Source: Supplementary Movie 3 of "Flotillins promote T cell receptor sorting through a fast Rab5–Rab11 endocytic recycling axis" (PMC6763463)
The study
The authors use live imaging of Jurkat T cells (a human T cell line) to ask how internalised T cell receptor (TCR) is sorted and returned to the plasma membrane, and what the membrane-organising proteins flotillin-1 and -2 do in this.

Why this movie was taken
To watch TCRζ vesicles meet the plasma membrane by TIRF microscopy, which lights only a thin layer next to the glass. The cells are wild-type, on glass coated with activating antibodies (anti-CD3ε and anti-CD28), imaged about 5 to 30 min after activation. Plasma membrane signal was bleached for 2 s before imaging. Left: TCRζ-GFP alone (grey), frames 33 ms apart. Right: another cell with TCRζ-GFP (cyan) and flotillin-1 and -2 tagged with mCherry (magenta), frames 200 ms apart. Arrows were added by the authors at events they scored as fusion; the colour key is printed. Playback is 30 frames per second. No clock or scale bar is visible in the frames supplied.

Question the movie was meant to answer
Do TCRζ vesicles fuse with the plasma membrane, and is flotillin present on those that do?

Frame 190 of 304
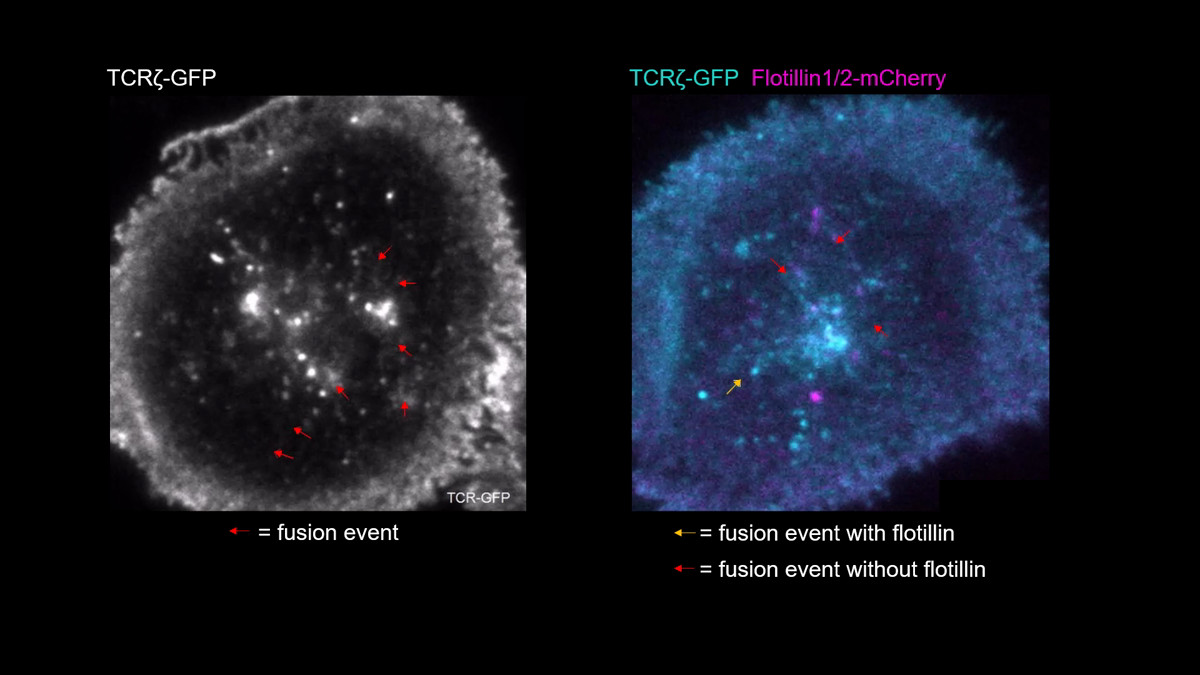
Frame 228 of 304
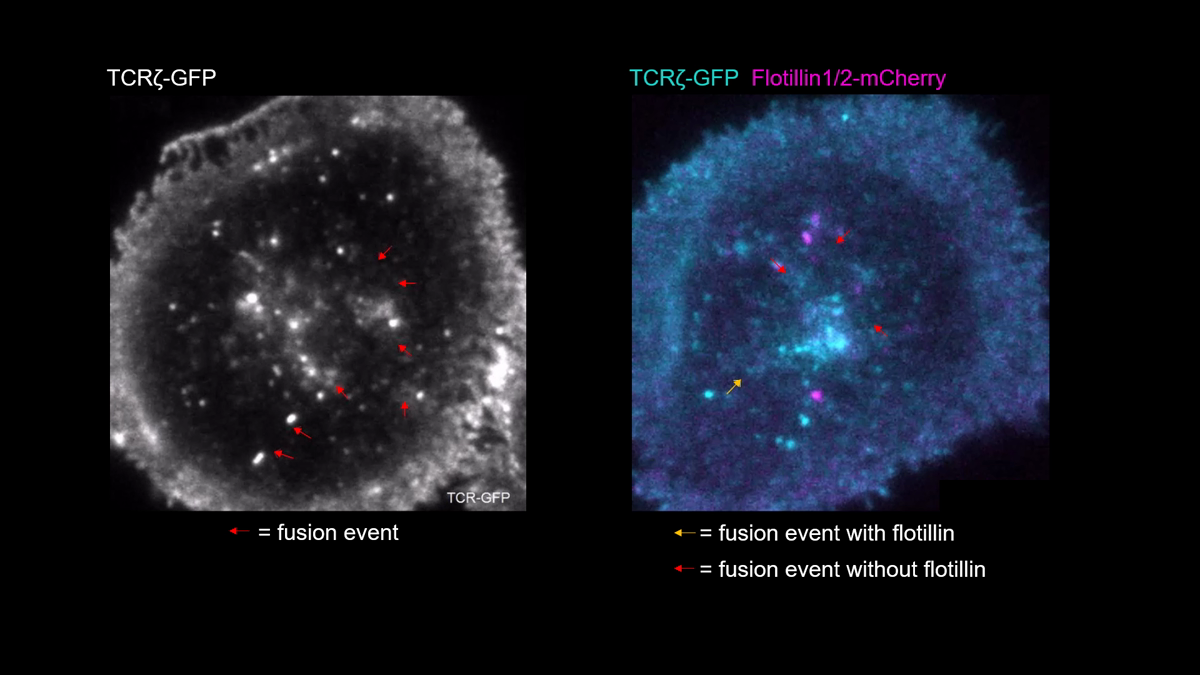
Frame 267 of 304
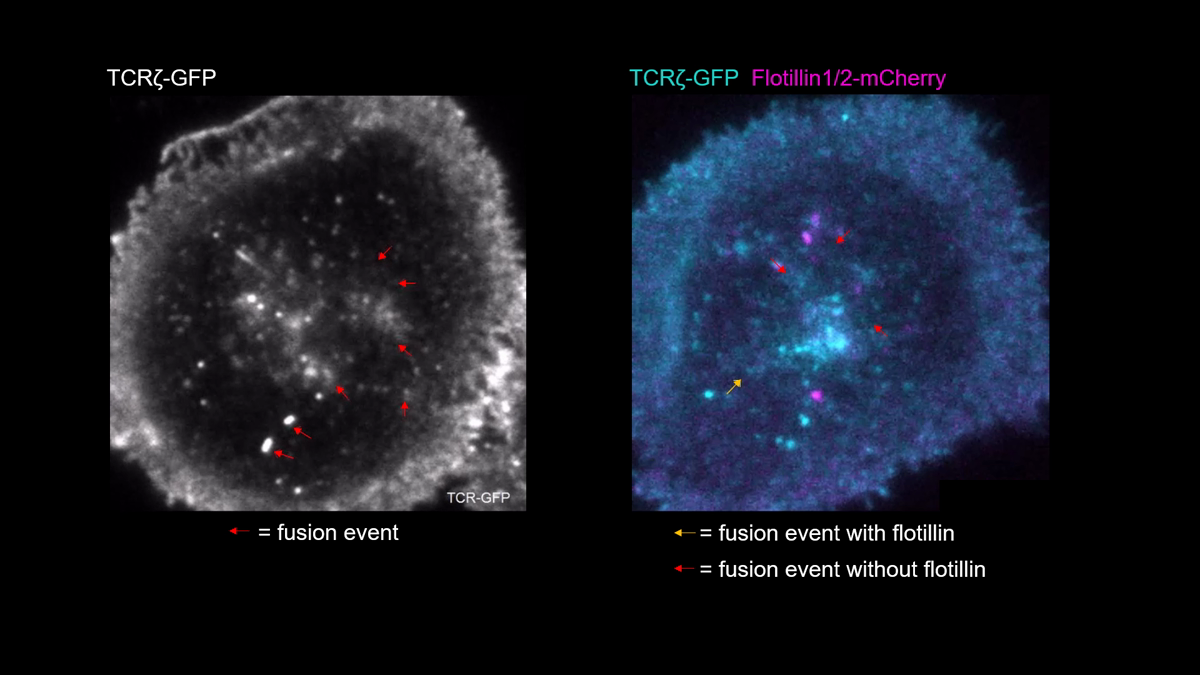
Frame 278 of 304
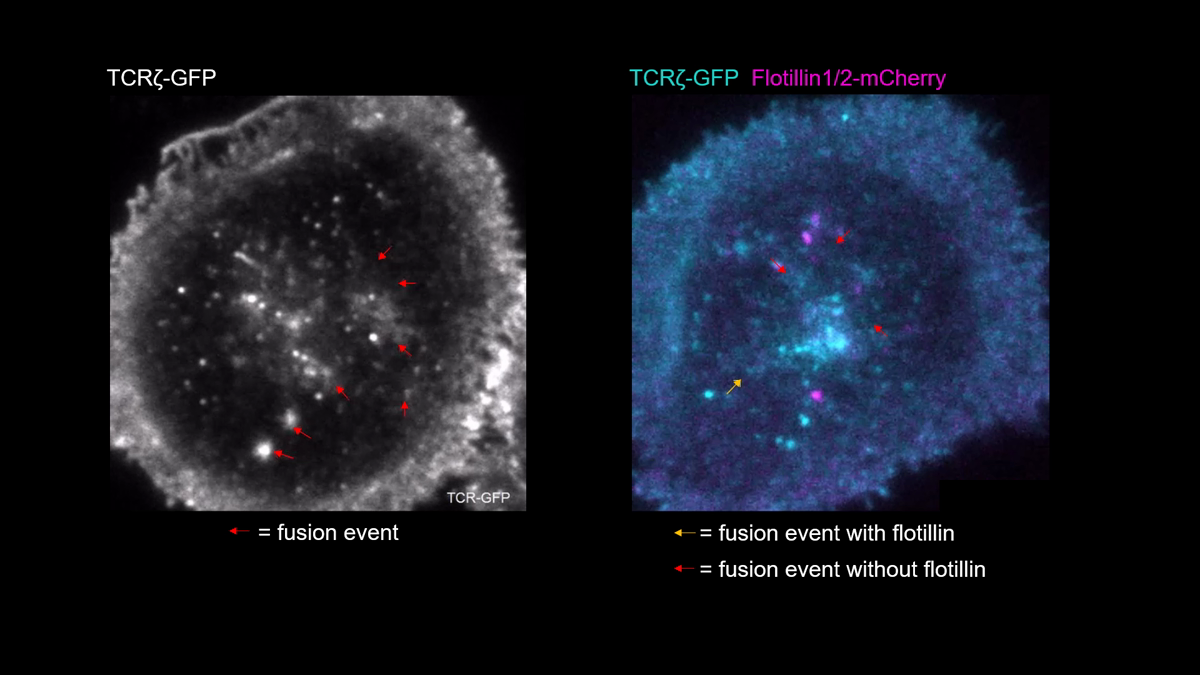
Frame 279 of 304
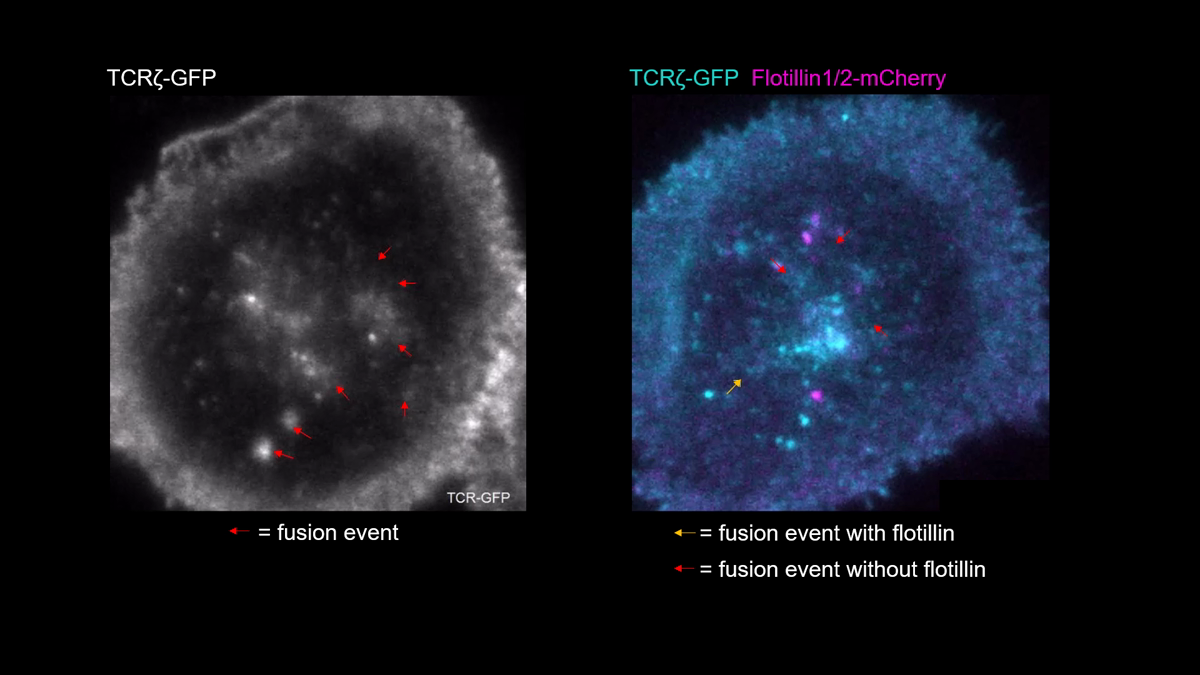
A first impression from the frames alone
Two TCRζ carriers converge before they release almost together. The lower carrier first appears farther toward the periphery (frame 216), then creeps inward toward its neighbour through frames 225, 242 and 251. By eye the gap between them shrinks to roughly half. The upper carrier barely moves after frame 216. The pair then sits close together until both show haloes by frame 277. The notes report the near-synchrony, but not that the carriers came together first. Inference: they may be gathered at a common docking patch, joined by a thin tubule, or carried along one cytoskeletal track to one fusion-competent site. Any of these would explain the shared timing without a cell-wide signal. Chance remains possible with one pair.

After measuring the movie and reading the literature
Fusing vesicle pair converges; ordinary inward transport suffices
In one cell, one receptor-carrying vesicle slid inward toward a neighbour and about half a second later both fused with the cell surface in the same video frame; but only one of the cell's two same-moment pairs came together in this way, so the approach is best read as ordinary inward transport, with the cause of the shared timing untested.

This rests on one converging pair in one cell, and no cause could be tested: there is no microtubule, exocyst or calcium label and no set of converging pairs to compare with random neighbours.

The movement is real. The lower of two bright, rod-shaped TCRζ carriers appears at frame 214 and slides inward, lengthwise, toward a slower neighbour. The gap falls from 70 px at frame 214 to 61 at 216, 40 at 241 and 30 at 248. The reader's 'roughly half' is right. But the approach is over by 248, the gap widens to about 34 px, and fusion begins about 0.6 s later.

The endings are alike. The lower rod becomes round at 268 and the upper at 269; both bright areas jump at 270 and haloes spread from about 272. Rounding first is not special to this pair: 4 of 5 elongated arrowed carriers did it, while one burst still elongated.

Does coming together explain fusing together? The same cell holds controls. Of two pairs bursting within one frame, only this one converged: the other burst at 157 and 158 about 75 px apart, its gap 72.6-75.3 px from frame 135, though it had narrowed by about 5 px just before that. A third pair, 36 px apart, fused eight file frames apart after drifting slightly away from each other. So synchrony does not need a close approach, and closeness does not ensure synchrony.

Inward motion is usual among long-moving bright tracks: 6 of 7, or 5 of 5 away from the left cell edge, the focal carrier included. Its heading fits the footprint centre nearly as well as the neighbour. Nine other interior pairs also roughly halved their gap, but five share one moving carrier, so I give no rate. Inward transport followed by a stop is enough; that it ran on microtubules is inferred.

Some results lean the other way. The upper carrier steps slightly toward the lower at 243-248, a faint ridge joins them from 248, and two one-frame pairs among seven arrowed events has a chance probability of 0.016. That figure is post hoc and rises to 0.15 with twelve events; at least one unmarked burst exists. A local patch is therefore not excluded.

Movie 4 left shows one recognisable burst and no pair, a weak test. The source counts fusions and cargo; the text passages found, Fig. 3 and the supplement searches show no pairs or pre-fusion motion. The nearest opened paper finds neuronal fusions clustered in space but random in time. What is left as new is one anecdote.

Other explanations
Common docking patch or local signal, about 0.13. For: same-frame burst about 33 px apart after ~0.6 s nearly stationary. Against: 33 px is several spot widths; E4/E5 does nearly the same at 75 px; E1/E2 at 36 px does not. Not testable without labels.

Thin tubule joining them, about 0.05. For: line intensity 24-30 against 16-22 just outside, frames 248-272, and no such ridge at 218-230. Against: two saturated rods near each other add light on that line; no bridge is resolved; the visible tail at 248-261 points away from the neighbour; the haloes are separate.

Cell-wide trigger, about 0.07 as cause of the shared timing. For: would cover E4/E5, and an unmarked cluster at (384,309) also enlarges at about 156-163. Against: many bright carriers do not burst then. This is a different claim from convergence.

Chance timing (compatible with the committed reading): arrowed onsets are 20, 28, 33, 157, 158, 270, 270. At least one pair within one unique frame: P=0.23. At least two: P=0.016 for 7 events, 0.15 for 12, 0.65 for 20. All post hoc; at least one unmarked burst exists (278,372 at ~250).

Imaging artefact: rejected. The blur follows onset, duplicates are identical frames, and neighbouring spots keep their shape at 268-270.

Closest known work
Nearest: PMC11190432 (opened), pHusion: VAMP2 exocytosis in developing neurons is clustered in space yet random in time. Same: asks whether neighbouring fusions are coupled. Differs: neurons, many events, no tracking of carriers before fusion. Left as new: one anecdotal TCRζ carrier pair, in one Jurkat cell, that approached before a same-frame burst.

PMC6763463 (opened, source): same vesicles and movie; fusion rate and cargo, no pairs. PMC6277416 (opened): vesicles and exocyst arrive seconds before fusion; single vesicles, epithelial cells. PMC5525284 (opened): spreading of TfR and Langerin after single fusions in TIRF. PMC5913236 (opened): same lab's TCR endocytic network; no paired fusion in passages read. PMC4571095 (abstract only): Rab11, exocyst and SNAREs in recycling vesicle fusion.

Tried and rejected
Misidentified carrier (the reader's refuter): rejected; track continuous from 214 to fusion. Faint spot near the lower arrow at 204-208 as an earlier visit: discontinuous, not claimed. Bridge: ridge found, explainable by glare. Aster-haze heading (103.6 deg): the search hit its window edge; discarded, so heading to the true haze centre is not measured. Burst detector: recovers 6 of 7 arrowed events by position but also many moving spots, so it was not used to count all events. E4 track before about frame 125 follows another faint smear; not used.

Pair base rate: 24 of 323 linked pairs shrank to 0.55 or less, but this needs care. The 24 include the focal pair, and 14 involve tracks at the left cell edge. Of the 10 interior ones, 9 are not the focal pair and 5 of those 9 share a single mover (frames 134-211). The denominator was not recomputed without the edge, and fusion of those pairs was not scored. It shows that such approaches occur elsewhere in the cell, not a reliable rate.

Rod rounding before bursting: seen in 4 of 5 elongated arrowed carriers (E1, E5, E7, E8); E3 burst while still elongated (aspect 1.8); E2 and E4 were already nearly round.

